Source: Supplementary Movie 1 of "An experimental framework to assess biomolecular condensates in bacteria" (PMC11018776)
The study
The authors assemble a set of live-cell tests in Escherichia coli for judging the physical nature of protein assemblies in bacteria. Their main test protein is McdB, from the cyanobacterium Synechococcus elongatus, where it helps position carboxysomes. E. coli lacks its usual binding partners.

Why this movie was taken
It is the first, simple overexpression test. E. coli BL21 (Arctic Express) cells carry a plasmid with McdB fused to the fluorescent protein mNeonGreen (mNG-McdB) under a T7 promoter. Expression was induced with 1 mM IPTG and 0.2% arabinose, and the cells were filmed on an LB agarose pad containing both inducers (the text gives 25 °C). Wide-field microscopy, 100x objective, one image per minute from 0 to 4 h post-induction; the printed clock reads hours:minutes. Left: phase contrast (gray). Middle: mNG-McdB fluorescence (green). Right: merge. Scale bar 5 µm.

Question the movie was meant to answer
How is mNG-McdB distributed inside the cells over time after induction, and what happens to the cells meanwhile?

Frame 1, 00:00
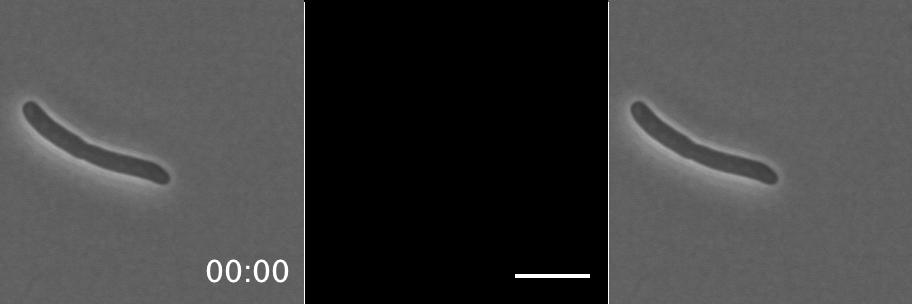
The system is a single E. coli BL21 cell turned into a test tube for one foreign protein. In this strain, inducer drives production of T7 RNA polymerase, which transcribes the plasmid's mNG-McdB gene, and ribosomes then fill the cytoplasm with the fusion. In its native cyanobacterium, McdB works with the ATPase McdA to space carboxysomes along the nucleoid. Here those partners are absent, so where McdB goes should depend mainly on its self-association, its concentration, and the crowded cytoplasm with its central nucleoid. The experiment asks whether the rising protein stays dispersed or gathers into foci, at what level, where in the cell, and how growth and division fare meanwhile.

At induction the cell holds no detectable mNG-McdB: the fluorescence channel is blank, so any leaky expression lies below the display threshold, and mNeonGreen still has to be made and mature. The cell body is evenly phase-dark with a smooth outline, indicating an intact, dense cytoplasm without visible inclusions. It is about 11 µm long and 1 µm wide, long for E. coli, and a shallow notch near midcell suggests that septation has probably begun there. The cell therefore looks like a late predivisional one, perhaps with division delayed by the cool temperature.

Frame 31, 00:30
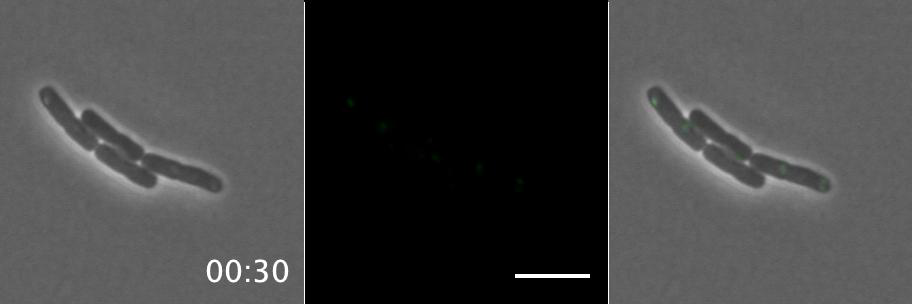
The cells have begun making mNG-McdB, and even the earliest detectable protein is clustered rather than spread evenly. The first very faint foci rise above the blank background at about 15 min and are plain by 25–30 min. Each outer cell holds one near its old pole and another near midcell, while the inner cells show less. These sites suggest that nucleoids exclude the assemblies into DNA-poor spaces. Some foci coincide with pale spots in phase contrast that become visible at roughly the same time, so the assemblies are already dense enough to differ optically from cytoplasm. Self-association at low concentration could produce this, but so could misfolded aggregates, and the display may hide a dim diffuse pool.

Expression has not yet slowed growth: total cell length has nearly doubled. The mother splits by about 10 min, the daughters slide past each other, and both divide again by 20 min. Two divisions this close mean the second was already prepared, so the earlier idea of cold-delayed division is only one possibility; a long cell carrying several chromosomes fits equally well.

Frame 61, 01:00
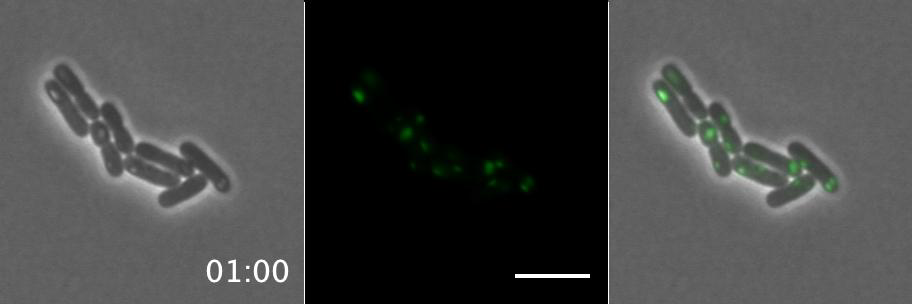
MNG-McdB keeps accumulating, and most of the new protein appears to join assemblies that already exist. The outer cell's old-pole focus stays put and brightens steadily. The focus near its division site is inherited as a new-pole focus when all four cells divide by 35 min, and it then enlarges. Several smaller foci also become visible, so nucleation or fresh maturation continues. Inheritance is uneven: sisters born without a large focus remain dim, with only faint, more diffuse signal, as expected if large assemblies are trapped at poles by nucleoids.

The biggest foci now match pale inclusions in phase contrast, so they are substantial bodies that differ optically from cytoplasm. Growth and fixed position fit either condensates or solid inclusion bodies.

Cells still elongate, with total length up by roughly half, and some are constricting again. One divides off-centre by 60 min, leaving a short, rounded cell largely occupied by its focus; the inclusion has possibly displaced the nucleoid and shifted the septum.

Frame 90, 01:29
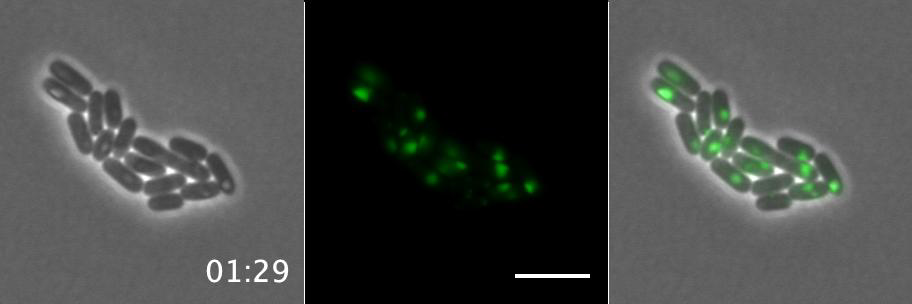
Division is now sorting the assemblies into a lopsided lineage. A near-synchronous wave of septation between 60 and about 75 min takes the microcolony from roughly nine cells to about fifteen, mostly near 3 µm long; one longer cell is still constricting at the end. Wherever a big focus sat at one pole, it passes whole to one daughter, leaving the sister almost dark. These dark sisters carry the same induced gene yet brighten little by 89 min, so much of the visible signal is probably inherited protein, though synthesis may also vary between cells.

Inside the focus-bearing cells mNG-McdB keeps accumulating, and the inclusions become larger and simpler. A pair of small foci at the outermost cell's pole becomes one brighter body by about 80 min, suggesting coalescence, although overlap in wide-field would look similar. At the opposite end, the large inclusion now stretches lengthwise, perhaps because it spans the cell's width. After the wave, the cells, dark sisters included, elongate only modestly, so slowing is possible but unproven.

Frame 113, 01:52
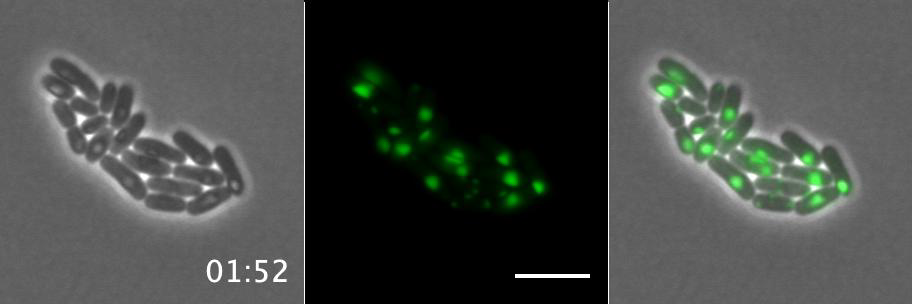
New synthesis is now showing in cells that inherited almost no visible mNG-McdB. The two dark cells along the colony's lower edge develop several tiny foci while older foci elsewhere keep brightening. This revises the earlier emphasis on inheritance: those sisters do express, but probably have to nucleate afresh, while cells with a large assembly concentrate new protein there.

Consolidation continues unevenly. In the outer cell beside them, two neighbouring foci become one larger body by about 104 min, consistent with fusion, though overlap or growth of one focus could look similar. Near the colony's centre, lobed clusters brighten without rounding up; slow relaxation, solid material or signal from touching cells could explain this.

Growth persists but looks slower than in the first hour, with many cells lengthening only modestly. Septation is no longer synchronous: scattered divisions raise the count to about nineteen. One occurs off-centre around 104–107 min, separating a short, inclusion-filled cell from a smaller, nearly dark sister, so even inclusion-laden cells can still divide.

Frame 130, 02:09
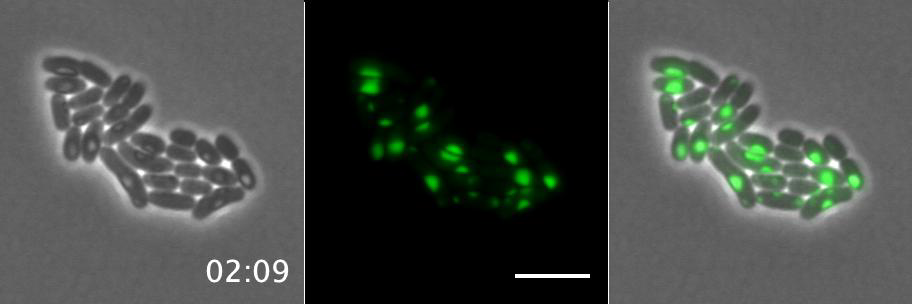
Another burst of septation is splitting the colony into cells with large inclusions and cells nearly free of visible mNG-McdB. Several cells divide, mostly around 118–127 min, taking the count to roughly the mid-twenties. In at least four of these divisions, one daughter keeps the whole large focus and its sister is nearly dark. No large body is visibly cut by a septum, consistent with assemblies trapped beside the nucleoid and outside the division plane. One upper-edge cell behaves differently: it constricts deeply beside its large inclusion by about 02:00 but still shows no clear gap at 02:09, so its septation may be lagging.

Some new daughters are only about 2 µm long, against about 3 µm after the earlier wave, and the gap between waves has lengthened. Growth has probably slowed while committed divisions still finish.

The central lobed cluster now looks like two inclusions facing each other across a dark boundary, probably in adjacent cells, so its shape no longer argues for slow relaxation. The supposedly fused body in the lower outer cell now appears as separate spots, weakening the earlier fusion reading.

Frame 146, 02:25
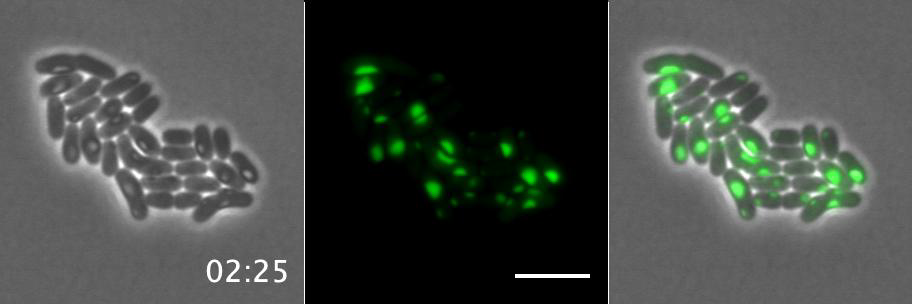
The colony adds mass slowly while mNG-McdB keeps accumulating in bodies that stay where they are. The colony's footprint grows by only about 12% over these 16 minutes, and three divisions finish, bringing the count to the high twenties. A long lower-flank cell splits by about 02:17: one daughter keeps the large inclusion plus a faint spot at its far pole, and the shorter sister is almost dark. A mid-colony cell likewise splits by about 02:20 into a focus-bearing and a nearly dark cell. A weakly fluorescent cell on the lower edge also splits, and both daughters carry small foci. The upper-edge cell that had constricted deeply beside its inclusion still does not separate; its notch becomes shallower while both halves lengthen, which suggests stalled septation, although two tightly abutting daughters could look similar.

The paired central inclusions tilt with their cells yet keep a dark gap, supporting the reading that they sit in neighbours. Another pair, farther up, draws together as its cells shift; membranes probably prevent fusion there, so closeness alone says nothing about fluidity.

Faint spots appear near the poles of previously dark cells, consistent with continuing synthesis and late nucleation. Slower growth could reflect expression burden, cool temperature or crowding; without an uninduced control, these cannot be separated.

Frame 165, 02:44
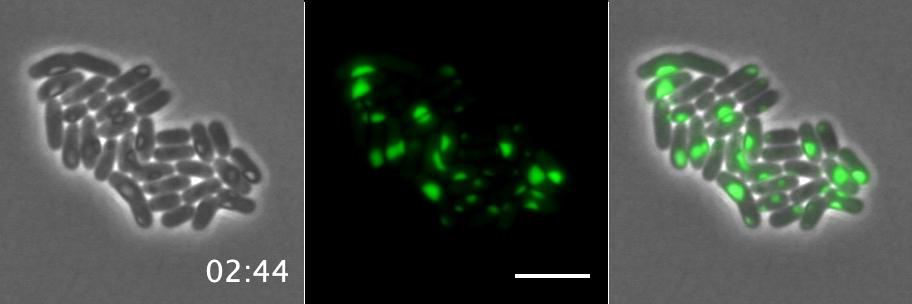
Growth is now showing mainly as cells shoving one another, while the mNG-McdB bodies travel with their hosts. Lower-edge rods swing apart and open a gap, and a mid-colony cell swings upright between about 02:34 and 02:38. Its inclusion slides past the neighbour's, from side by side to nearly end to end, so these are clearly bodies in separate cells. The neighbour's body now looks longer and curved along the cell edge. Farther up, on the flank, a rounded inclusion becomes oblong by 02:31 and keeps lengthening; its bright area grows by about a third over the interval, so added or newly visible material explains this better than deformation alone, perhaps a second body coming alongside or into focus as the cell turns.

Divisions are few. The bent lower outer cell splits off a nearly dark rod by about 02:37 and keeps two neighbouring bodies itself. Another division, near 02:38, leaves a short, nearly dark cell beside a focus-bearing sister. Small lower-edge foci enlarge and faint spots emerge in dark upper-edge cells, so synthesis probably continues. In the long lower-flank cell, the large body and far-pole spot remain separate despite sharing a cytoplasm; the nucleoid probably keeps them from meeting.

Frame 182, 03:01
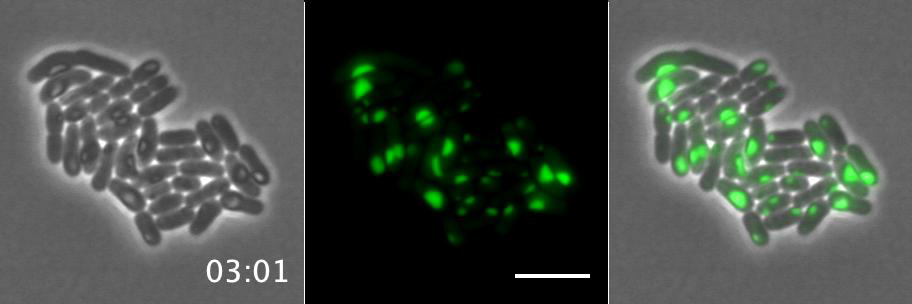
A new set of divisions finishes, and in one cell two mNG-McdB bodies become one. At least five cells complete or nearly complete septation: the long lower-flank cell by about 02:55, an interior lower cell, a left-flank cell whose septum is deep by 03:01, and two dark rods on the upper flank. At the lower flank, one daughter keeps the large inclusion and the shorter sister takes the far-pole body, which is clearly pale in phase but only weakly fluorescent, perhaps through immature mNeonGreen or defocus. So occupying opposite poles gives both daughters an assembly.

In the lower outer cell near one end of the colony, two neighbouring bodies merge. One dims almost in place from about 02:46 and is gone as a separate spot by 02:51, while its neighbour brightens within a faint glow; their combined signal stays within about 10%. The two pale spots in phase also become one. Coalescence would fit, as would ripening, in which one body dissolves and the other recaptures its protein, and either would imply mobile molecules. A rolling cell could still mimic this, because an earlier apparent fusion in this lineage later reappeared as separate spots.

Elsewhere most large bodies hold their places: the facing inclusions in the upper half keep their gap and the curved body stays curved. The oblong flank body narrows to a faint waist but is not clearly divided.

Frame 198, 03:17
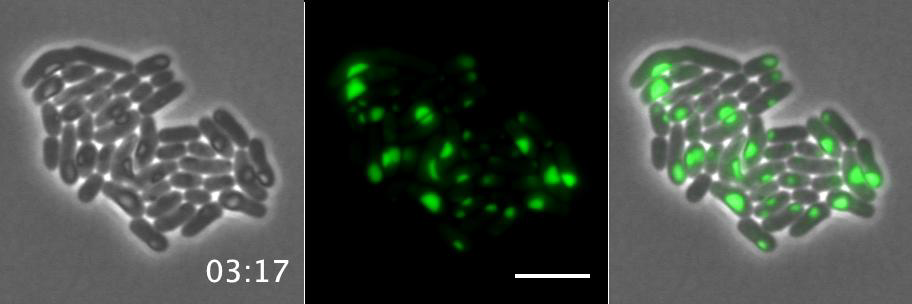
Division keeps separating mNG-McdB-rich cells from nearly dark ones, while the large assemblies mostly hold their shape. At least four cells finish septating by roughly 03:06–03:13: a dark rod on the lower flank, two weakly fluorescent rods in the interior, and a cell with a large inclusion near the upper edge, whose sister is nearly dark. Division therefore continues despite bulky inclusions in many relatives, and the colony's footprint still grows by about 10% in this interval.

In the cell born near 02:55 with a pale but weakly fluorescent polar body, that body becomes a distinct fluorescent focus. Continued recruitment or mNeonGreen maturation would fit, though a shift into focus could contribute.

On the flank, the two-lobed body loses its already shallow cleft by about 03:06–03:09 and remains one oblong mass. It also becomes slightly stubbier while its brightness stays level, so fusion with slow, partial relaxation is possible if both lobes share a cytoplasm, but cell tilt or overlap could hide a gap. The facing pair in the upper half, probably divided by membranes, keeps its dark boundary, and the curved body still does not round up, perhaps because its cell confines it. Shape alone therefore cannot distinguish slow, viscous condensates from solid inclusions.

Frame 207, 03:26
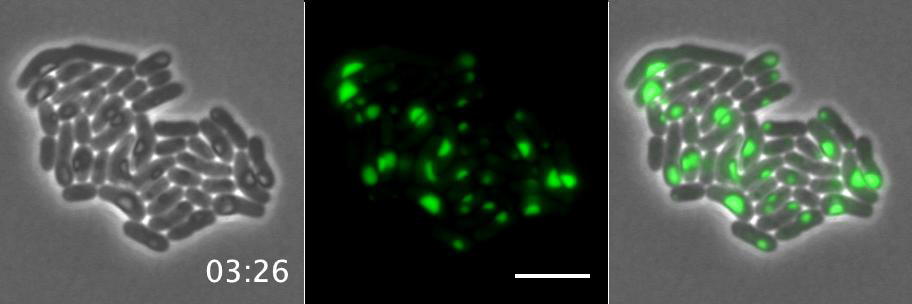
The colony is in a quiet phase between divisions: cells pack together and turn slightly while the mNG-McdB bodies keep their size and place within their hosts. The clearest movement is mechanical. A nearly dark cell on the lower flank, which stuck out obliquely, swings flat against its neighbours by 03:20, and the outermost lower rod also tilts toward the colony. Growth of nearby cells, together with adhesion or surface tension on the pad, probably drives this. I see no clearly completed division, but new ones are being prepared: a lower-rim rod, a dark rod at the upper end of the other half and a long interior rod all show constrictions by 03:26. The long, arched cell on the upper edge keeps only a kink where it had constricted more than an hour before, without an obvious septum.

The facing pair in the upper half keeps its dark boundary, the curved body stays curved, and a group of small foci near the upper flank remains distinct. The oblong flank body has a slightly waisted outline but still a single brightness peak, so two lobes have not clearly reappeared and the earlier fusion reading stays open. The whole colony's signal rises only about 3% in nine minutes, so accumulation is slow just now, although bleaching or a small focus shift could mask some synthesis.

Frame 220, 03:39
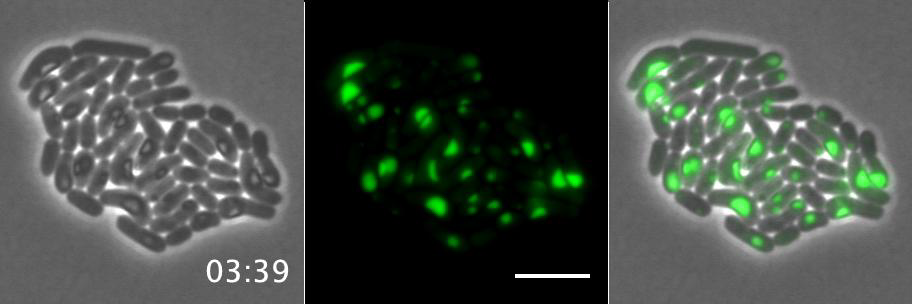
The quiet phase ends: at least six cells finish septating, so mNG-McdB-loaded cells are still dividing more than 3.5 h after induction. A lower-rim rod, a dark rod on the outer flank and a long interior rod split first, by about 03:32. The arched upper-edge cell, about 9.5 µm long, separates slightly off-centre by about 03:37, apparently at the kink where it constricted around 02:00; the delay suggests septation that stalled and then resumed. The shorter daughter keeps the large polar inclusion, and the sister, 5–6 µm long, is nearly dark. In the notch between the colony's two halves, a rod with one polar focus also splits by 03:37–03:39, as does a left-flank cell, again into focus-bearing and nearly dark cells, as expected if assemblies rarely cross the division plane.

Pressure from growing neighbours probably moves cells too. The notch narrows, one interior cell swings upright around 03:32–03:35, and a dark lower-flank cell tilts outward. As the notch closes, small foci in two different cells meet and look like a doublet, another case where apposition across membranes could pass for fusion.

The facing pair in the upper half keeps its gap and the curved body stays curved. The large assemblies barely brighten, by a few per cent at most; only the very brightest approach the display limit, so their accumulation is probably slow.

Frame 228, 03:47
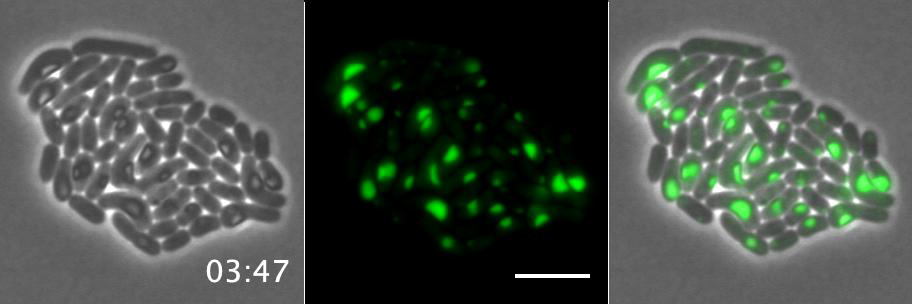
Growth and division continue, and the clearest new mNG-McdB signal is in weakly expressing cells rather than in the large assemblies. Over these eight minutes several faint spots become distinct in nearly dark cells, especially around the upper half and the notch, and some brighten by half or more while the large bodies change by only a few per cent. This fits late nucleation and continued recruitment; because many weak spots sharpen together, a small focus shift could still contribute.

At least two divisions finish. At the colony's outer end, a cell with a large inclusion separates from a dark sister by about 03:43, and an inner cell on the lower rim splits by about 03:45 with a focus in one daughter. The nearly dark sister from the recent upper-edge division lengthens by several per cent, showing that it is still growing without a large inclusion. Along the lower edge, a focus-bearing rod pivots against the neighbour with the large inclusion and carries its focus with it.

The inclusion at the outer end and the one in its neighbour remain angular and separated by a thin gap. Their persistent shapes suggest cell confinement, solid material or very slow relaxation; the movie cannot distinguish these.

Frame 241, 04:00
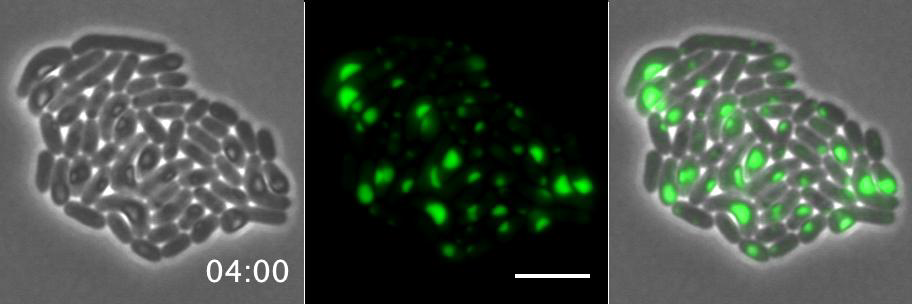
Four hours after induction the colony, now about 55 cells, is still growing and dividing, and weakly expressing cells are still gaining visible mNG-McdB foci. The long upper-edge sister extends by roughly another 10% and now shows faint spots. Similar spots strengthen in dim cells around the notch, which makes continued synthesis and late nucleation more likely than a brief focus shift, though it does not exclude one. On the lower edge, a rod with one polar focus splits between about 03:51 and 03:56, leaving a focus-bearing daughter and a dark one.

Beside the curved body, a large oblong inclusion suddenly looks rounder and brighter between 03:52 and 03:54 and stays so. Its host's outline changes in the same two minutes, from angular to a plump oval with the pale body at its centre, so the cell has most likely turned to show the inclusion from another side; relaxation of soft material need not be involved. In the facing pair in the upper half, one body dims and blurs, probably as its cell tilts out of focus, and the outer-end pair remains separate.

Overall, McdB self-assembles without its cyanobacterial partners into persistent, unevenly inherited bodies that cells tolerate. Distribution and shape alone cannot show whether these are fluid condensates or solid aggregates; that needs tests of molecular exchange and reversibility.

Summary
IPTG and arabinose turn a single E. coli cell into a factory for mNG-McdB, which self-associates without its cyanobacterial partners. At 00:00 no protein is detectable. The first faint foci rise above background at about 15 min and are plain by 25–30 min, already clustered near poles and midcell, probably in spaces the nucleoid leaves free. Over the next hour, existing assemblies enlarge and become pale inclusions in phase contrast, so they are substantial bodies. Division then sorts them: by 01:29 about fifteen cells include bright and nearly dark sisters, because a polar body usually passes whole to one daughter. From about 01:50, dim cells form new small foci, so they too express the protein. From 02:44 onward large bodies mostly travel with their hosts as cells push past one another, though two bodies in one cell merge at about 02:51. Growth slows gradually: the colony's footprint roughly doubles in the first hour but grows only about 1.4-fold in the last. Divisions continue in bursts, and by 04:00 about 55 cells carry very unequal loads.

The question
The movie answers the descriptive question clearly. mNG-McdB is concentrated in foci from first detection, and these become large, mostly polar or cell-filling inclusions, unevenly distributed among cells (01:29, 02:44, 04:00). In earlier work McdB fused to another fluorescent protein also formed polar foci in E. coli, alongside a dilute cytoplasmic pool, while the tag alone stayed diffuse (PMC10554743), so McdB probably drives the clustering here. Cells remain intact, elongate and divide throughout, although many later daughters are shorter. The movie only partly answers what expression costs, because without an uninduced control, burden cannot be separated from cool temperature or crowding. A dim diffuse pool could be hidden by the display. It does not settle whether the bodies are fluid condensates or solid aggregates: most apparent fusions were ambiguous, and the one lasting merger hints at mobile material without proving it.

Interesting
First, inclusion inheritance creates lasting differences between genetically identical sisters. Daughters without a body start nearly dark, then form small foci (01:29–04:00). This could mean an inherited assembly captures new protein while its sister must nucleate afresh. I am confident of the asymmetry, less so of the cause. Lineage tracking of total fluorescence, with a separate T7 expression reporter, would distinguish inheritance from unequal synthesis.

Second, one upper-edge cell constricted deeply beside its large inclusion by about 02:00, did not separate, lost most of its notch while growing to about 9.5 µm, and divided only by 03:37, apparently at the same site. The inclusion may have hindered septation, for example by displacing the nucleoid or division proteins, or the halves may have been two daughters pressed end to end. This is a single cell; DNA, FtsZ and membrane labelling, compared with uninduced cells, would test it.

Third, the bodies give mixed signs about their material state. In the lower outer cell two merged by 02:51 with their combined signal nearly conserved, and an oblong flank body grew slowly stubbier from 02:51 to about 03:35 at constant brightness, as soft material would. Others stayed curved or angular for an hour or more, and the sudden rounding near 03:54 is probably a cell turning. Confinement, slow relaxation or solid material could explain the rest, and I cannot choose. Photobleaching recovery and three-dimensional imaging, plus cell-wall removal to release confinement, would help.

